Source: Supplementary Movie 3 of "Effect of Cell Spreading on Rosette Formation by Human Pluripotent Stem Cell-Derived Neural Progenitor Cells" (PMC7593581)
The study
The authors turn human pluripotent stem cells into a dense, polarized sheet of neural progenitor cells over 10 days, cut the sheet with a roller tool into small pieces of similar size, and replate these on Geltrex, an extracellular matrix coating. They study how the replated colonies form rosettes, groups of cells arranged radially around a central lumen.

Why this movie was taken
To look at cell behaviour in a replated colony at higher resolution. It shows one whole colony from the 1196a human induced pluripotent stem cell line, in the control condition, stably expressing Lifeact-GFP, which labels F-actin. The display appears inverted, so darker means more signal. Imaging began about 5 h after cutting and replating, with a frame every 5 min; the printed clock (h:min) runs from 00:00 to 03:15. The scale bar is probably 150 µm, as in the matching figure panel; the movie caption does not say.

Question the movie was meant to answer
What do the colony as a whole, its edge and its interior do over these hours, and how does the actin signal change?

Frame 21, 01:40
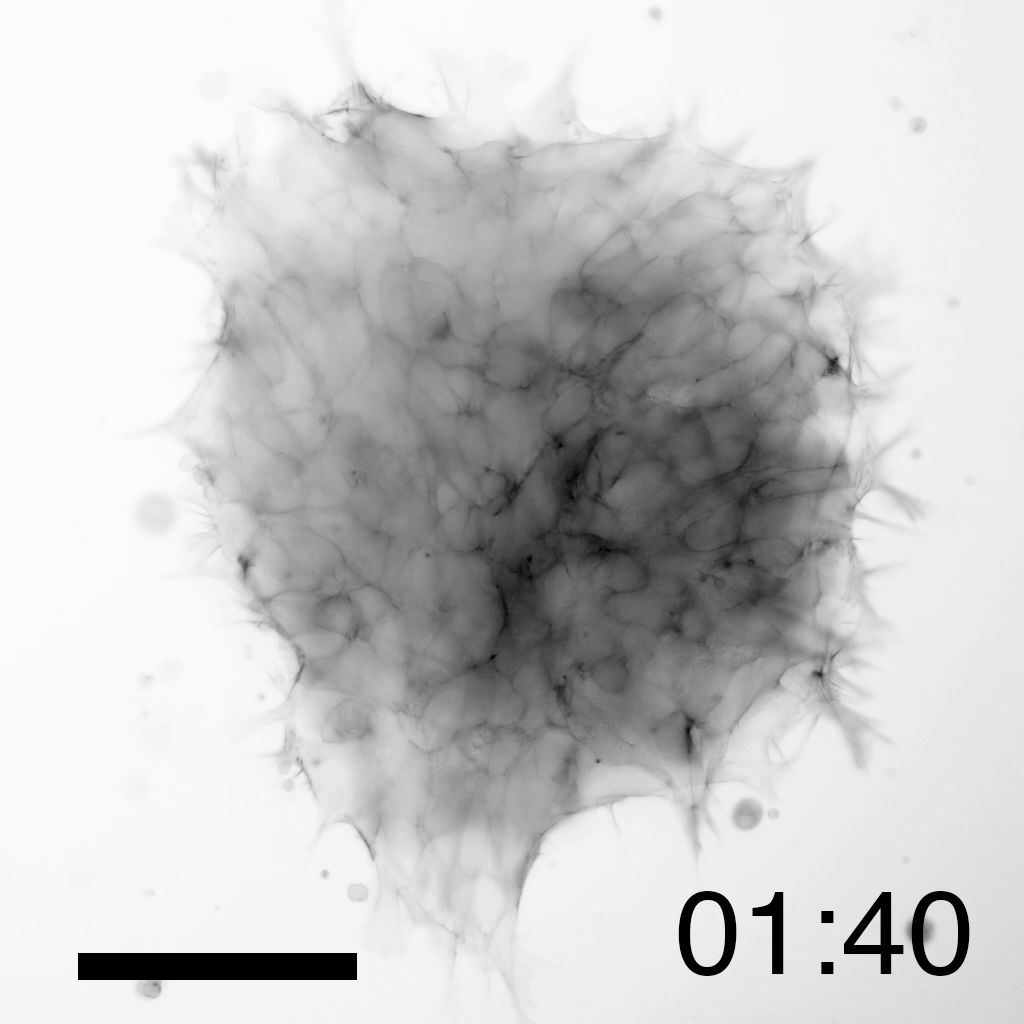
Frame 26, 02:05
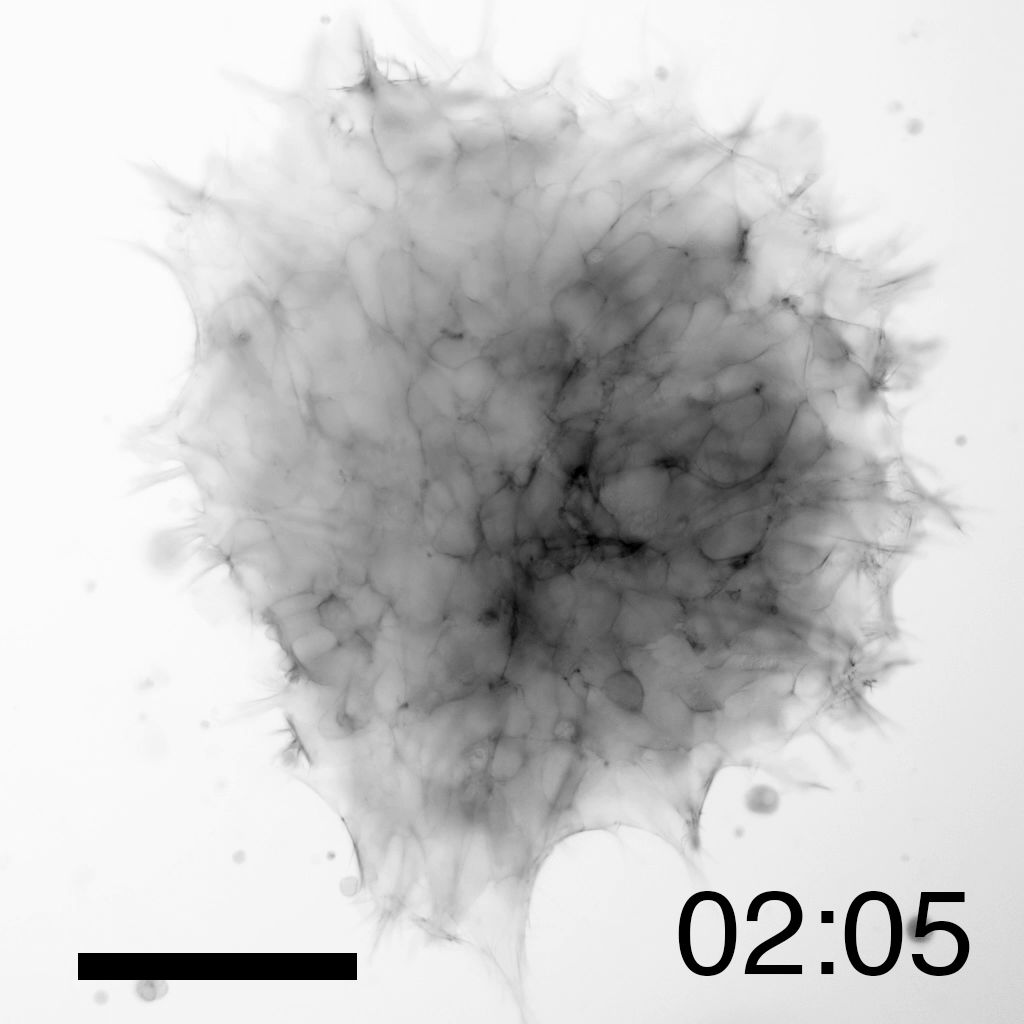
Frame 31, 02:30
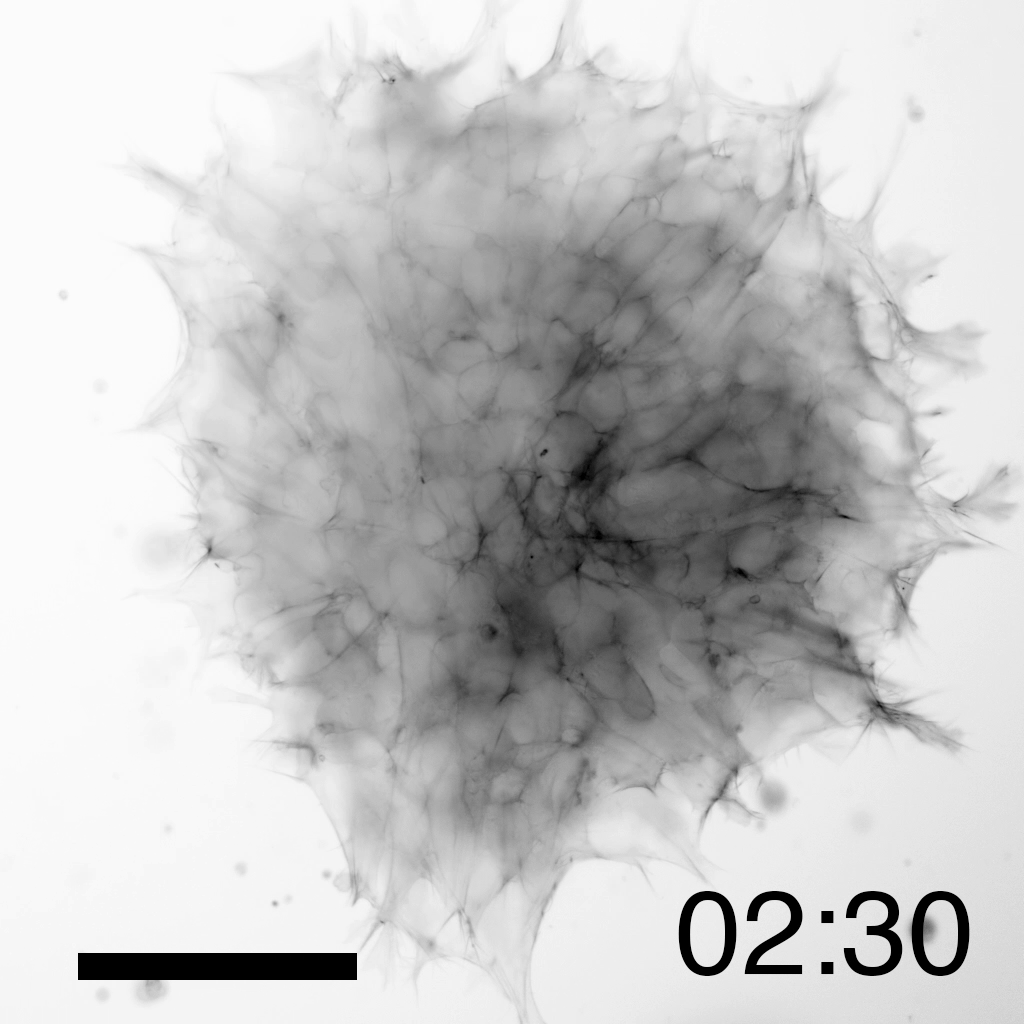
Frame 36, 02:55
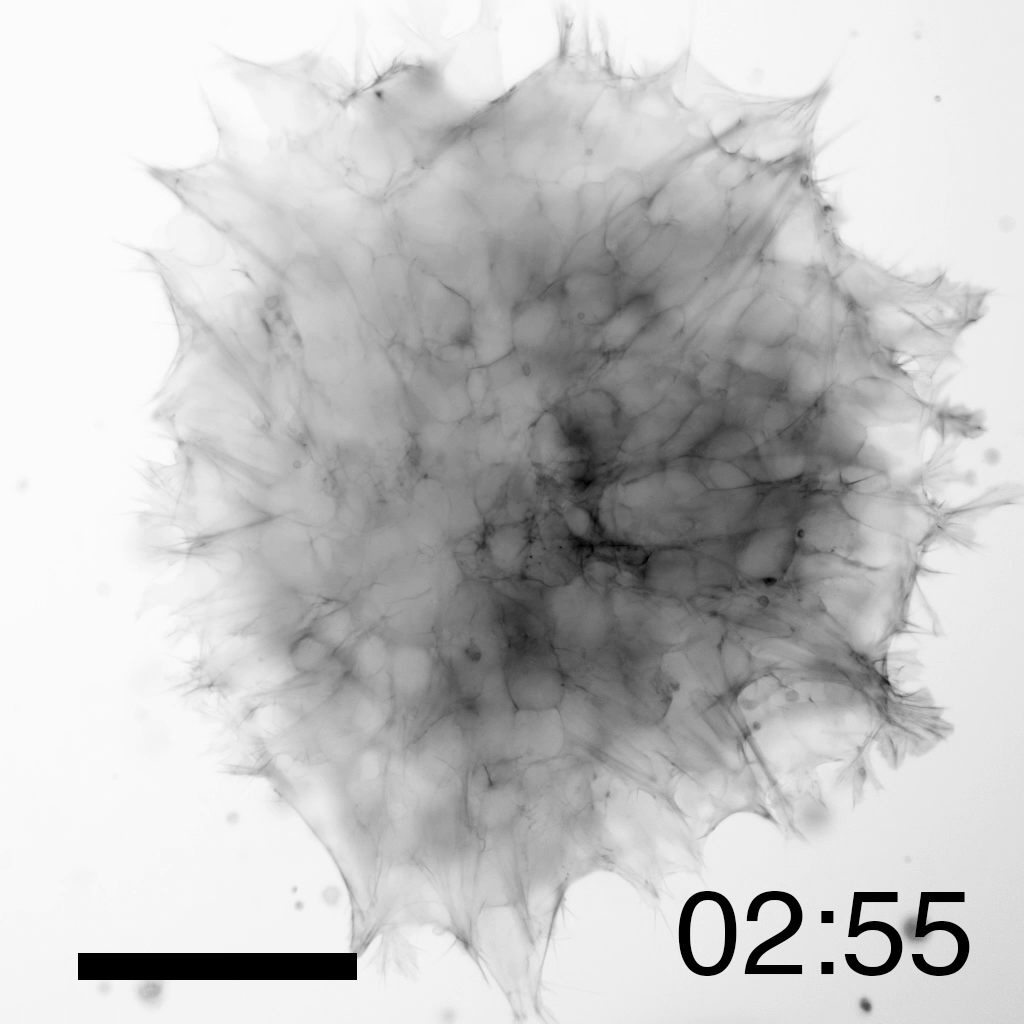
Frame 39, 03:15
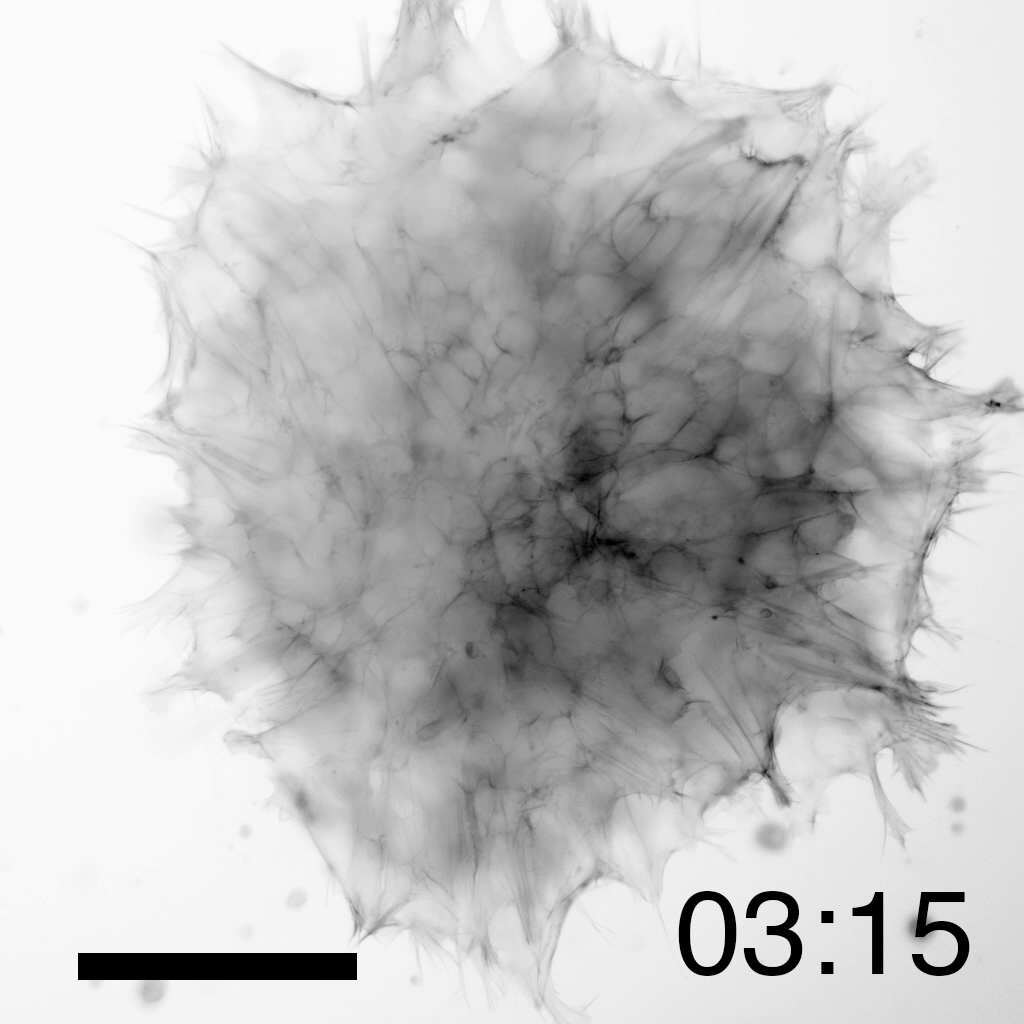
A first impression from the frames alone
A small actin-rimmed ellipse persists inside the central cluster and may be a nascent lumen. The notes follow the large oval and report no lumen. A much smaller closed loop also sits within the densest actin. It is about 10 µm across at 01:55, and a small loop recurs there at 02:10-02:20. From about 02:40 to 03:00 it is a clearer pale ellipse of roughly 12 by 20 µm, if the bar is 150 µm. At 03:15 a star-like focus occupies the site and the ellipse is no longer distinct. Early apical lumens are often small and surrounded by dense actin, so this loop may be a better lumen candidate than the large oval. It could also be a small cell profile or a gap between crossing bundles, and I cannot be sure it is one object throughout.

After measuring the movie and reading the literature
Pale oval in actin cluster, lumen unproven
In one colony, a single small pale oval inside the actin-rich centre is real and widens for about 35 minutes before levelling off, but no available label can show whether it is a new lumen, and an ordinary cell or nucleus outline seems more likely.

The deciding tests for a lumen (apical, nuclear and membrane labels, z-stack, fluid dye) cannot be run on this movie, so its identity stays open. What follows concerns one oval in one colony.

Rosettes form when neural progenitors gather their apical ends at a shared point that later opens as a lumen. The reader saw a small pale ellipse within the densest actin and proposed it as that opening.

The ellipse is real. Video 5 is a twofold enlargement of the same recording (correlation 0.998), which fixes the scale but is not a repeat. The oval is visible in 14 of 14 frames from 25 to 38. Its half-maximum area rises from about 30 um2 at 02:05 to 110 um2 at 02:40, then stays level to 03:00, with frame-to-frame overlap of 0.57-0.90. A second seed agrees except at frame 34 (153 against 109 um2). The ring with a dot at 01:55 may be another object. At 03:15 the star lies beside the site, where a pale oval remains under crossing fibres.

The lumen reading has some support. The oval enlarges, and its contrast and rim darkness are unusually high among pale compartments. Against it, the actin rim is uneven: 44-83% of directions show a dark line. Surrounding texture is mildly radial, but similarly so around the neighbouring dark node. In Video 1 the outlined rosette centres look filled rather than hollow, judged by eye at lower resolution. Neither independent movie examined showed such an oval (0 of 2).

I favour a cell or nuclear profile. Its area is ordinary among compartments, its size is close to a nucleus in Supplementary Figure 4A, and in several frames it seems nested within a larger outline. Two measurements go against me: 110 um2 is above the largest rosette-cell basal area in Figure 4D, though inside the range for other cells, and the growth is large for a nucleus. My growth control from other compartments was inconclusive. Bundles at different heights could also frame a gap.

The source paper uses this recording for spreading and says centre cells spread basally; its centre panels end at 01:10, before the oval appears. Actin-rimmed lumens are known from fixed rosettes. Only the track of an unlabelled oval is left as new.

Cell or nuclear profile 57%, gap 17%, lumen 15%, vacuole 10%. Seen: a persistent, enlarging pale oval. Untested: its contents and the cause of its growth.

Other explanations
1) Nascent lumen, about 15%. For: trackable smooth oval, enlarges, rim darker than 88-97% of compartments at frames 22-38, timing near the paper's rosette initiation (8 h). Local texture around it is mildly radial in 4 of 4 frames (0.12-0.21; 83rd-94th percentile). Against: that is under 2 SD of the grid, and the neighbouring dark node scores similarly (0.09-0.21; higher at frame 33, equal at 39). The rim is uneven. Outlined rosette centres in Video 1 look filled, not hollow (by eye, no profile measured, low resolution). No apical marker.
2) Gap between bundles at different heights, about 17%. For: looks widefield; Methods name an Olympus IX-83 or IncuCyte and the passages read describe no z-stack; fibres cross the oval at frames 38-39. Against: smooth convex contour, tracked over frames 26-37.
3) Intracellular vacuole or internal apical compartment, about 10%. For: pale, round, nested, growing. Against: large; no marker. Apicosomes are a recalled lead, not tested.
4) Encoding artefact, under 1%: same object in two files.

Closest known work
Nearest: PMC7593581 (source, opened): same recording; reports basal spreading of centre cells and Lifeact foci as lumens; not this oval. Left as new: only the track of one unlabelled pale oval.
PMC9148965 (passages opened): fixed rosettes with F-actin/ZO-1 peaks around a low-signal lumen; mature and marker-defined.
PMC6205811 (passages opened): fixed time courses in which polarization foci become rings.
PMC10448396 (passages opened): review placing lumen formation last.
PMC4976216 (passages opened): actin-dependent apical initiation site in other epithelial cells.
PMC4608579 (search abstract only): live nuclear movement in established rosettes.

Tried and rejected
Watershed area (77-290 um2 over frames 22-38 apart from 71 at 23) was not used for size: basins run to the rim crest, and the frame-39 basin is misplaced. Growth control: 10 usable seeds, only 2 tracked for 11 frames, the ellipse and one other whose area jumped erratically; inconclusive. Radial texture did not separate ellipse from dark node. Five literature searches found no matching live observation. Not done: radial profiles of Video 1 foci, and any analysis of Videos 4 and 6.

